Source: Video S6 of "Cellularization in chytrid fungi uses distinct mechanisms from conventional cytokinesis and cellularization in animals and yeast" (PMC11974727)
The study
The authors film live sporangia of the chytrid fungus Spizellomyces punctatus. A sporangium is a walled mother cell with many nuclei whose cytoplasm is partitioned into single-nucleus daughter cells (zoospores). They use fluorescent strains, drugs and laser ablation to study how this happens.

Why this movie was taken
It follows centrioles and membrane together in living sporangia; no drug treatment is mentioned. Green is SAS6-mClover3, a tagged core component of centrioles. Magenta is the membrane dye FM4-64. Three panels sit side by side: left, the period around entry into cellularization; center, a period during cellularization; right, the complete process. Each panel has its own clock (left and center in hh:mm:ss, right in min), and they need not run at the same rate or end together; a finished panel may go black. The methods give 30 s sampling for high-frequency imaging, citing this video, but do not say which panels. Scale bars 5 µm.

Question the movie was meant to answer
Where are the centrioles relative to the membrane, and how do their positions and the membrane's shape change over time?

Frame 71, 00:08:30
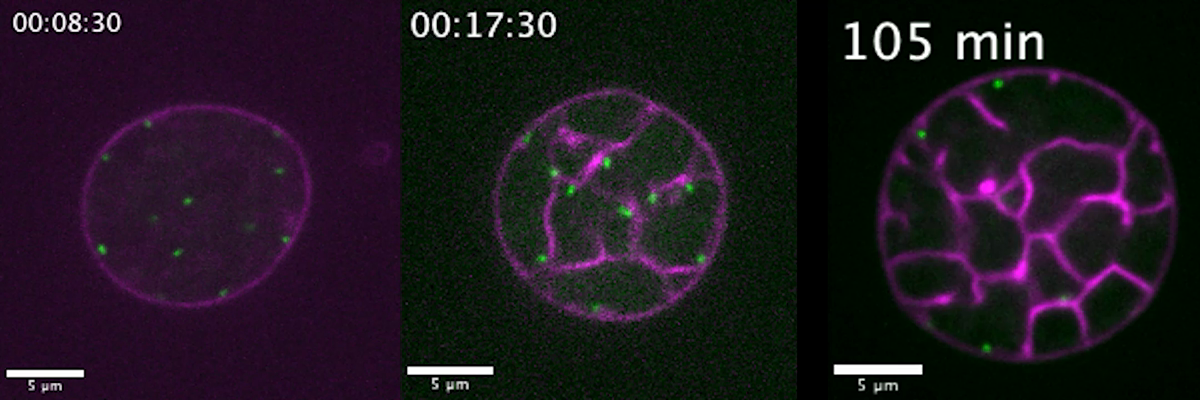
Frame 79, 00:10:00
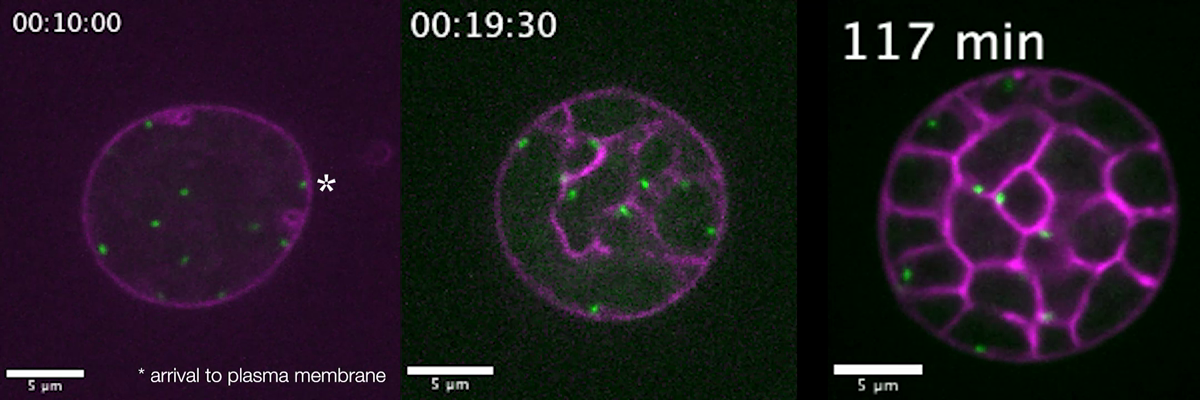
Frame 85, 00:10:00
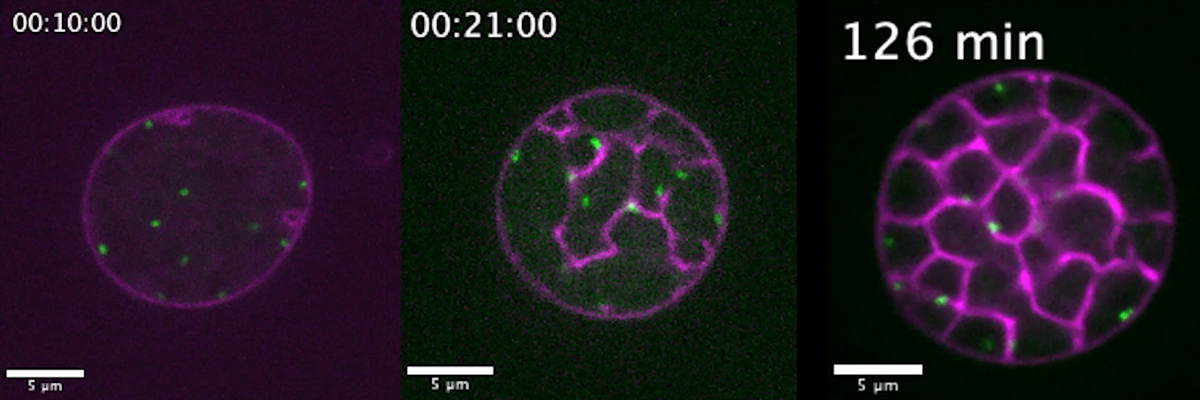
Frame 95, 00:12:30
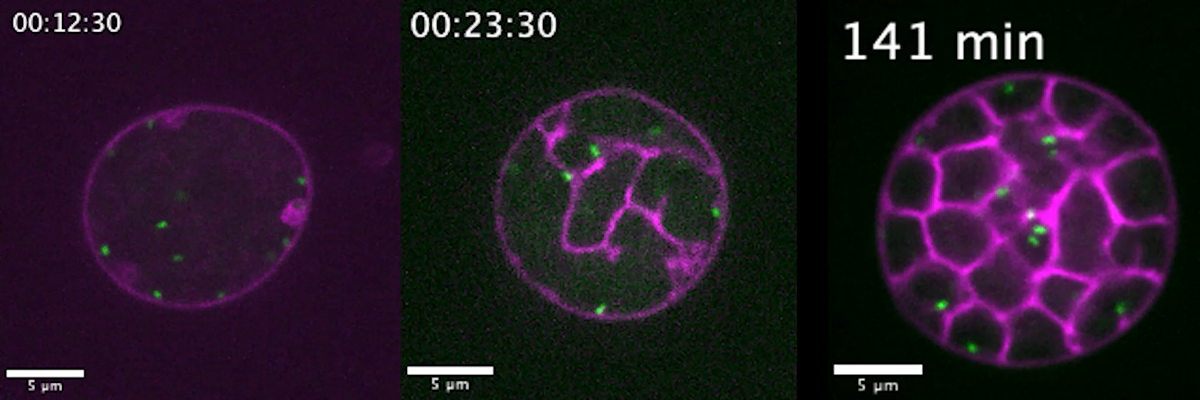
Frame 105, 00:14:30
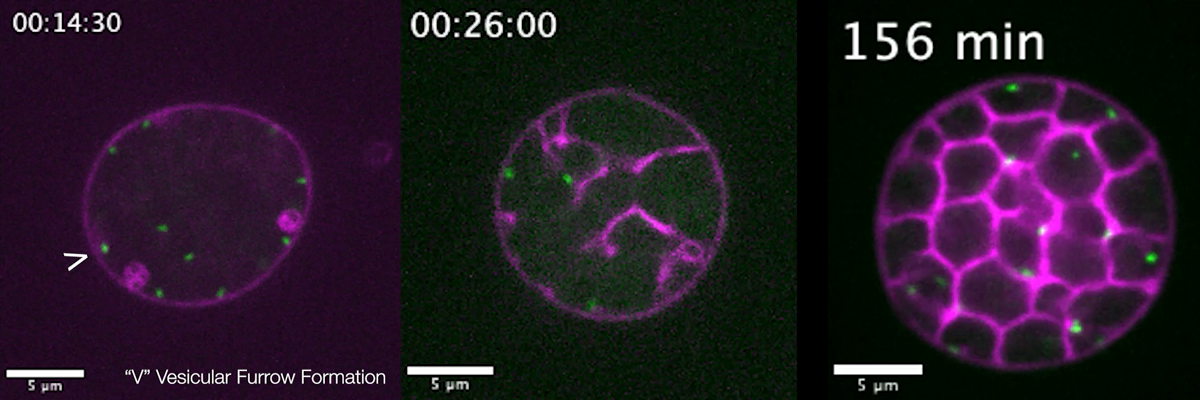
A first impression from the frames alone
Furrow pockets fade and return at fixed sites while docked centrioles persist. Seen: the upper and right-hand pockets fade and return repeatedly within minutes, different pockets change at different times, and the large ones are gone by 44:30 while several docked centrioles remain. Non-synchronous changes argue against whole-field focus drift alone. Inference: pockets may be reversible membrane reservoirs that exchange membrane with each other or with vesicles, with the docked centriole acting as the lasting site memory.

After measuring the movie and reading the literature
Early furrow pockets flicker, then regress unfinished
In one chytrid mother cell filmed every 30 seconds, early membrane pockets flickered for about half an hour and then shrank without becoming furrows in the filmed plane, most simply because the cell stalled under frequent light; the single optical section cannot say how much of the flicker is real shrinkage.

Three tests are missing and limit everything below: no z-stack, no light-dose control, and only one cell followed from entry at 30 s.

What is seen. In that cell, 2 of 3 cortical pockets fade and return, with six clear dips; the third is mostly steady with one late trough. The three do not fluctuate together, section area is stable and membrane brightness ends where it began, so bleaching or a shared focus drift is not enough. Sites are only roughly fixed: pockets slide by about their own width, and a second pocket appears on the right. Two pockets are gone by about 40 min and the right one ends as a remnant; inner-cortex membrane falls from 119 at its peak to 24-32, still above baseline. Centrioles at 4 of 8 cortical sites are present almost throughout. The sites nearest the upper and right pockets are scored less often, partly because they drift.

The first reader's mechanism is not supported. None of 3 pairs shows the opposite changes expected of exchange, and injected exchange of 20% was detectable on the pair tested; slow or small exchange would be missed. Large pockets are centred 1.3-2.0 um from the nearest in-section centriole, and 3 of the 4 most durable sites never carry one. Small magenta shoulders do persist at docked sites and could be small initials, so a weaker link to centrioles, as the paper proposes, is untouched.

Why the pockets dim from minute to minute is undecided. The lower-left trough looks like blur, and the right pocket disappears within 30 s while neighbouring centrioles stay bright; my size and sharpness test matched neither motion nor collapse cleanly.

The lasting loss is best read as a stalled Stage 1. Regression without furrows occurred in 1 of 1 cells followed from entry at 30 s and 0 of 5 sampled more slowly. The paper says sub-minute imaging typically prevents completion, likely by phototoxicity. That light did this here is inference. Against it, the 3-min cell also spent about 30 min in Stage 1, pocket survival at 3 min overlaps between the cells, and out-of-plane furrows cannot be excluded.

The kind of event is known: futile furrow attempts under Brefeldin A in the source and retraction of early invaginations under blebbistatin in Sphaeroforma. What remains is a single undrugged time course, worth fast z-stacks at two light doses before any claim about centriole memory.

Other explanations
(1) Z motion or tilt accounts for everything, including the final loss: about 25%. For: the lower-left pocket blurs at 34-35 min and returns as a ring. Undecided: size and edge fits match neither z motion nor shrinkage in simulation (peak 66->44->67, area 360->300->332, relative gradient 0.105->0.105->0.111); in dim right-pocket frames edges were relatively sharper and smaller (area 214->36), which goes against simple blur but may be residual background. Against: pockets fade at different times and none returns large after 40 min.
(2) Membrane exchange between pockets: about 5%. 0 of 3 pairs are anticorrelated (-0.04, 0.01, 0.21); injected exchange of 20% of lower-left signal gave r=-0.57, tested on one pair only, and 10% gave -0.25, near the null edge. Slow, small, or out-of-section exchange is not excluded.
(3) Docked centriole as site memory: about 8%. 3 of the 4 most durable sites (73, 207, 317) never carry a large pocket; the fourth (154) lies beside the lower-left one, which did not regrow by 44.5 min. Against my rejection: nearer centrioles could be out of plane, and small magenta shoulders persist at docked sites (10-22 versus 5-10 in gaps). At 73 degrees the centriole docks by about 7 min but magenta rises only later (11->24), which argues against pure green bleed-through; this was not tested directly.
(4) Normal Stage 1 to 2 with furrows out of plane: about 10%.
(5) Bleaching, in-plane drift, splices or display scaling: not the main cause.

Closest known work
Nearest: PMC11974727 (source, opened): same species, dye and movie; reports failure under sub-minute imaging and futile furrow attempts under Brefeldin A. Left as new: the undrugged time course of initials flickering and regressing in one cell. PMC6855841 (opened by passages): early invaginations retract under blebbistatin in Sphaeroforma arctica; same kind of regression, other organism, drug-induced. PMC9781077 (opened by passages): FM4-64-analogue-labelled invaginations in basidiomycete hyphae swell or flatten, are proposed as a reserve membrane pool, and may be cut tubes in one section; not cellularization, no centrioles. PMC13710129 (opened by passages): uncoordinated, slower furrows without microtubules in S. arctica; no regression passage found.

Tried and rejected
Whole-field focus as the common cause: 0 of 3 pairs co-fluctuate. Fast pairwise exchange: 0 of 3 pairs, injected positive control on one pair. Blur versus shrinkage: separable in simulation, inconclusive in the data. Three-minute survival, left versus right panel: overlapping, so it does not show abnormal flicker; only the left panel's lowest steps (0.70-0.77) fall below the right's. The 4.5-min spike is the arrow overlay and was discarded. An initial count of 91 time points was corrected to 90. A lower-left 'dip' from 26 to 36 min met the rule but is mostly slow decline. My earlier statement that all three pockets vanish was too wide: two do and one leaves a remnant.

